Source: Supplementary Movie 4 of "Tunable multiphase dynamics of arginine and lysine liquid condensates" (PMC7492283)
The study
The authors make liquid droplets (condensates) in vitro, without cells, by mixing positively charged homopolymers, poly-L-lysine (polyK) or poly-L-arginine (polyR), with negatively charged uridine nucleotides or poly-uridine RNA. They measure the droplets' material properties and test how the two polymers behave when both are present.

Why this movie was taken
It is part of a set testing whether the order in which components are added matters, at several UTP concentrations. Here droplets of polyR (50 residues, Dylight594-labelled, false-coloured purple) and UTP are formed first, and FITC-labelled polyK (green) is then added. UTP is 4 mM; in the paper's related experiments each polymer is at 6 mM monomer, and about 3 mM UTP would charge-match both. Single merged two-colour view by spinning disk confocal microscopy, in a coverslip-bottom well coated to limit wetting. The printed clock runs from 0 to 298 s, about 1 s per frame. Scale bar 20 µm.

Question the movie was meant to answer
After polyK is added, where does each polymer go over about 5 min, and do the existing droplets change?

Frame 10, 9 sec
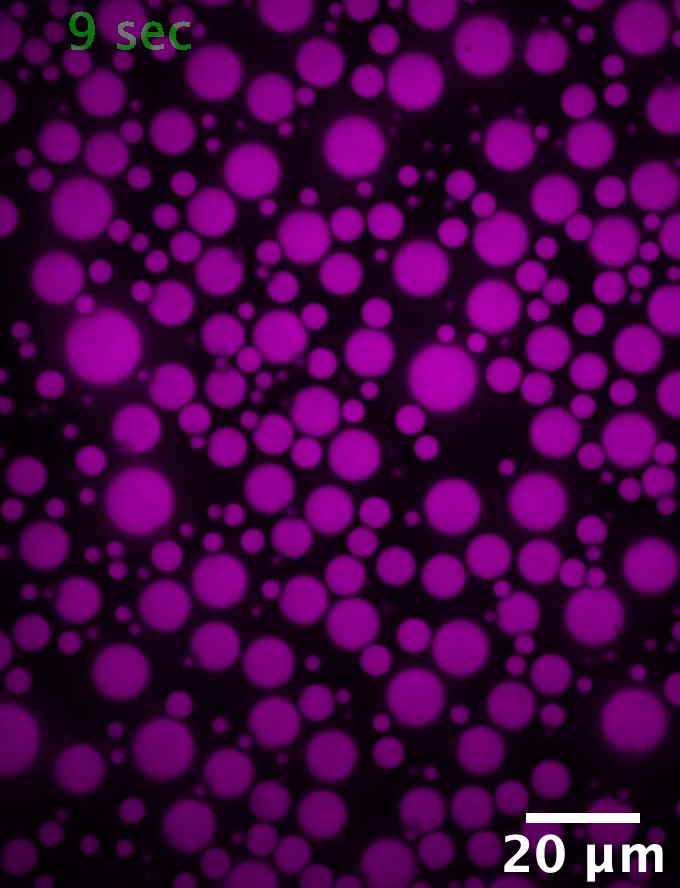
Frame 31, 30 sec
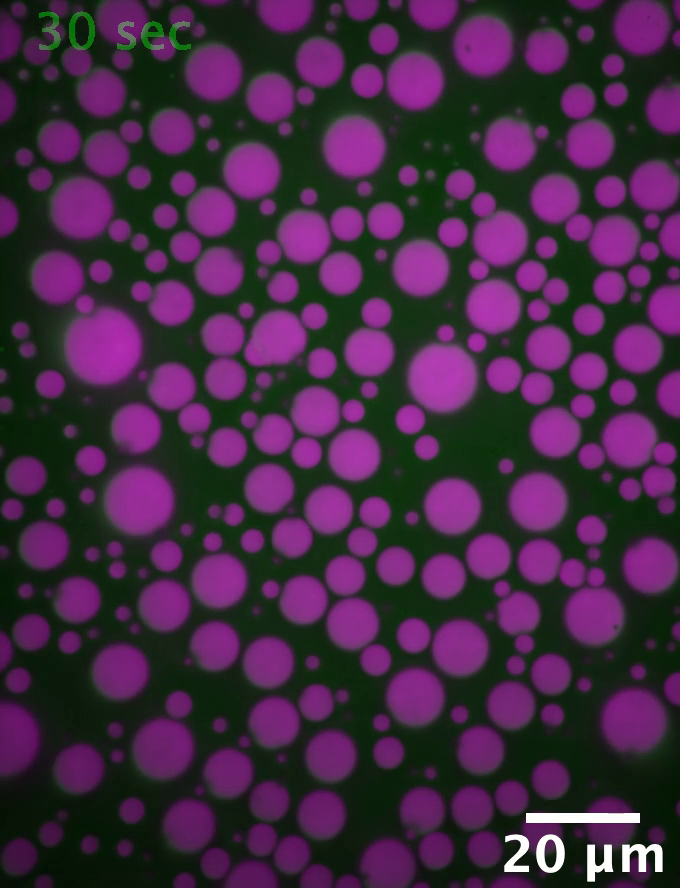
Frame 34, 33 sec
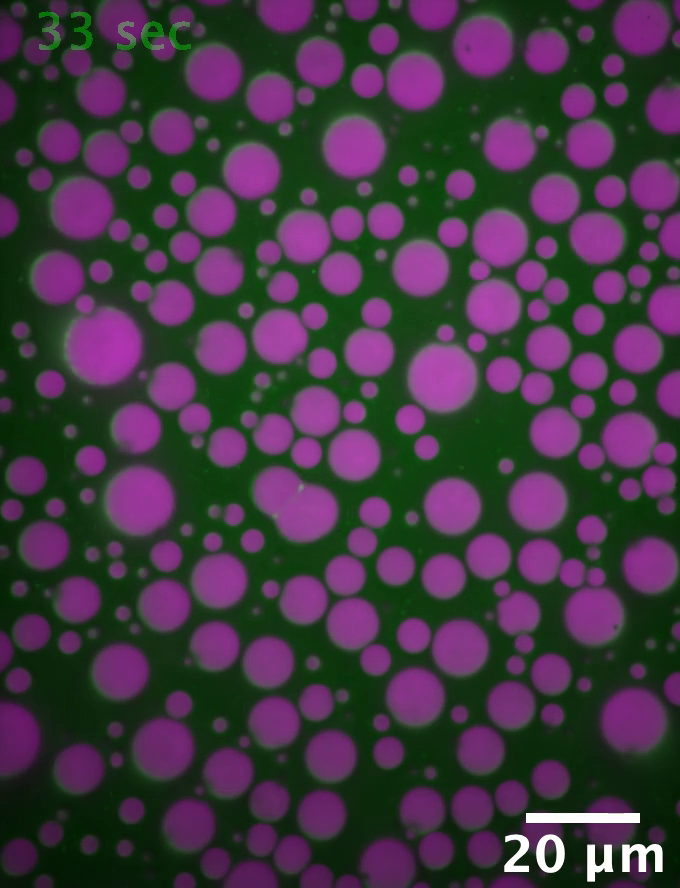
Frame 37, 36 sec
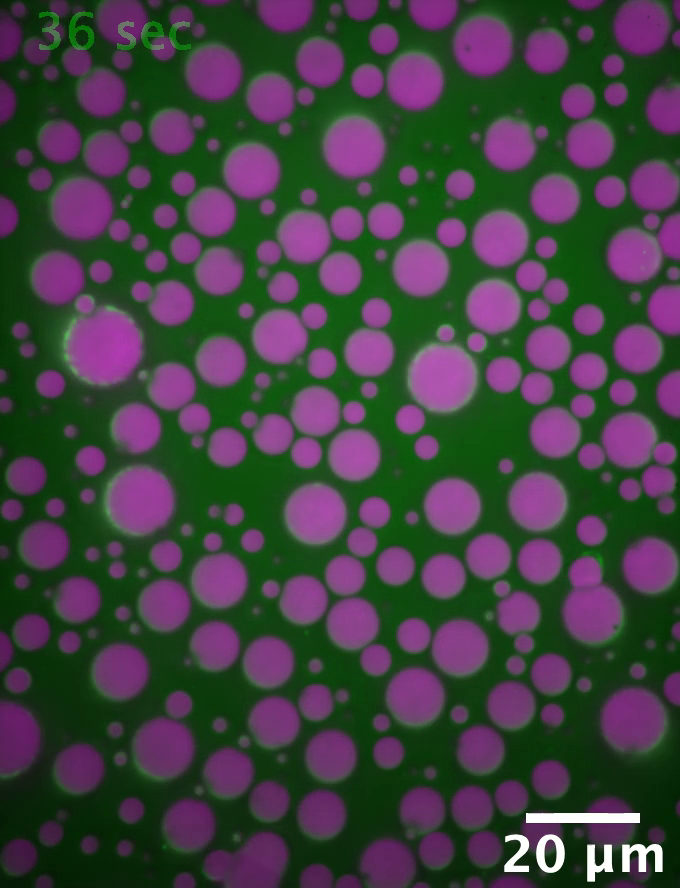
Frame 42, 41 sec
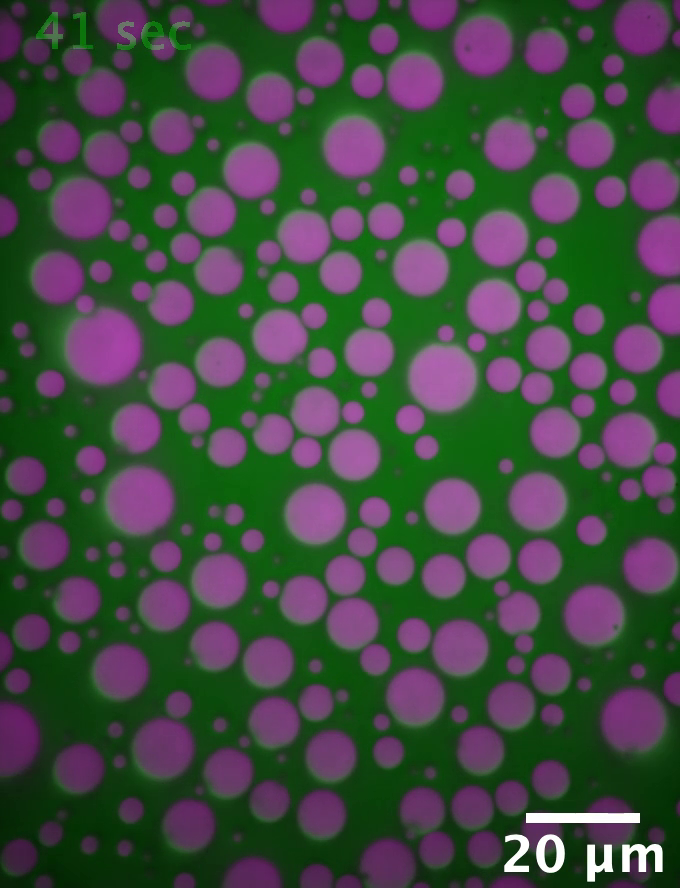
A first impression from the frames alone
A burst of polyR droplet fusion coincides with polyK arrival although most unfused droplets barely move. Seen: contacts stay unfused until FITC appears, then about ten fusions occur in about 10 s and each rounds up within seconds. Most droplets outside the fusing groups keep their positions between 25 and 41 s, which weakens the idea that flow swept droplets together, although a brief push or pressure pulse is still possible. Inference: polyK transiently removes a barrier at the contacts, perhaps by neutralising UTP-rich surfaces, and a later charge excess restores it. That would make coalescence depend on a passing surface state rather than on bulk fluidity.

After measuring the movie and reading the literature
Droplets merge in a burst as polylysine arrives
In three of three movies with 1.5-4 mM UTP, polyarginine droplets resting close together fused in a burst of a few seconds as polylysine reached them, while a polylysine-rich phase briefly formed on droplet surfaces, and then fused far less; what causes this was not tested.

What could not be tested comes first: no movie shows buffer, salt or unlabelled polyK added alone, and surface charge was never measured. The burst is seen; its cause is inferred.

The polyR/UTP droplets lie close together on a non-wetting surface, and none fuses in the first 29 frames. FITC-polyK appears at frame 24-25. In frames 30-37 about 20 droplets are lost by fusion at about six independent sites, some as cascades; the rate then falls 14-fold, though not to zero (6 losses in 40 s), while about 45 near-contacts remain. By eye, 6 of 7 sites are real.

Droplets were not visibly swept together. The 153 survivors moved a median of 0.04 um, 19 of 20 lost droplets moved less than 0.5 px beforehand, and survivors' median radius changed by under 1%. A defocus knock at frame 9 caused nothing.

The burst occurs in 3 of 3 movies at 1.5-4 mM UTP. Movie 3 has 0 losses before frame 19, 21 in frames 19-25 and 2 in the next 52. Movie 2 has 8 in frames 14-17 and none in the following 24. It is not shown at 15 mM: Movie 5 has no losses in its first, dim, 10 s of polyK, and its later merging was not counted.

The first reader missed a partner event. Green polyK-rich beads and rims form on droplets in frames 31-38 and are gone by frame 40; rings come and go in Movies 3 and 2 too. My inference is that the mixture passes through a composition favouring polyK/UTP condensation and leaves it as polyK rises, which fits a passing surface state.

Charge neutralisation would fit, but several results pull against a simple version. Movie 2 is nominally charge-matched beforehand yet bursts. Few near-touching pairs had a lost member (9 of 49; 15 of 64 in Movie 3), and half of the lost droplets in the main movie had no resolved contact. A wetting bridge is the main rival: one neck is bright in frame 34, but in Movie 3 19 of 21 losses come by frame 22, as beads only begin to show. A push too small or vertical to see, and a salt effect, also stay open.

The paper says that on polyK addition 'initially no change is observed', and shows this order only at 1 h and 24 h. The nearest paper I opened, PMC11053090, links surface charge to fusion stability. Left as new is the seconds-long window and its coincidence with a transient surface phase; my searches were limited.

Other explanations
(1) Transient polyK-rich wetting film or capillary bridge, 0.3. For: bright spots at the neck of one fusing pair in frame 34; same window in 3 of 3 movies; a polyK shell exists on polyR at 1 h at 4 mM. Against: in Movie 3, 19 of 21 losses fall at frames 19-22 while clear beads and rings appear only at 22-25, and the first main-movie fusion at frame 30 precedes visible beads. A film too thin to see is not excluded; overlaps with the best explanation.
(2) Flow or pressure push from pipetting, 0.15. For: no buffer control; vertical or sub-pixel motion is invisible in one plane. Against: 0.04 um median displacement, and the main frame-9 defocus and Movie 3 field shift at frames 5-9 (2 of 2 knocks with usable tracking) gave no burst. The Movie 2 jump at frame 7 breaks tracking and is not usable as a control.
(3) Salt or ionic effect of the added solution (polyK hydrochloride), 0.12. Not testable here.
(4) Cascade alone, 0.03: real at some sites, but about six sites start within seven frames.
(5) Segmentation or splice artefact: 17 of 18 viewed sites across three movies are real fusions.

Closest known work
Nearest opened: PMC11053090 (passages). Same: condensates carry surface charge, and higher zeta potential could make them more stable against fusion, as emulsion theory predicts. Differs: no pulse of polycation and no fusion burst in the passages read. What is left as new is the seconds-long window and its coincidence with a surface phase that comes and goes.
PMC7492283 (source; passages and figures opened): same movies; reports the late polyK shell, not the burst.
Abstract or opening only, not opened: PMC12232295 (alpha-synuclein changes wetting in UTP/polylysine/R10 coacervates; nearly the same chemistry, different agent and outcome); PMC8588307 (surface tension of polyelectrolyte complexes falls toward charge stoichiometry; no fusion kinetics); PMC9306657 (reversible membranization of alginate/silk coacervates at non-neutral charge); PMC11788481 (simulated arrest of coalescence).

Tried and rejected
First segmentation gave no output, replaced. The first intensity summary of other movies crashed, redone. The green fine-structure index has early peaks in Movies 2 and 3 (frames 11, 17) that are mainly polyK filling gaps between droplets; only the later peaks (frames 15, 23) match rings seen by eye. Movie 2 track ends at frames 6 and 42 come from field jumps and were excluded; one at frame 8 is unresolved. Gap size did not predict fusion cleanly in the main movie (9 of 35, 0 of 14, 4 of 14, 7 of 33 pairs at <0, 0-1, 1-2, 2-4 px); better in Movie 3 (10 of 34, 5 of 30, 1 of 19, 3 of 47). 'Had a lost member' does not mean that this pair fused. Swelling as a cause rejected (median survivor ratio 1.007 and 1.008). Only 18 sites were checked by eye, not every track end. The late fall in contacts in the main movie was not read as fusion.

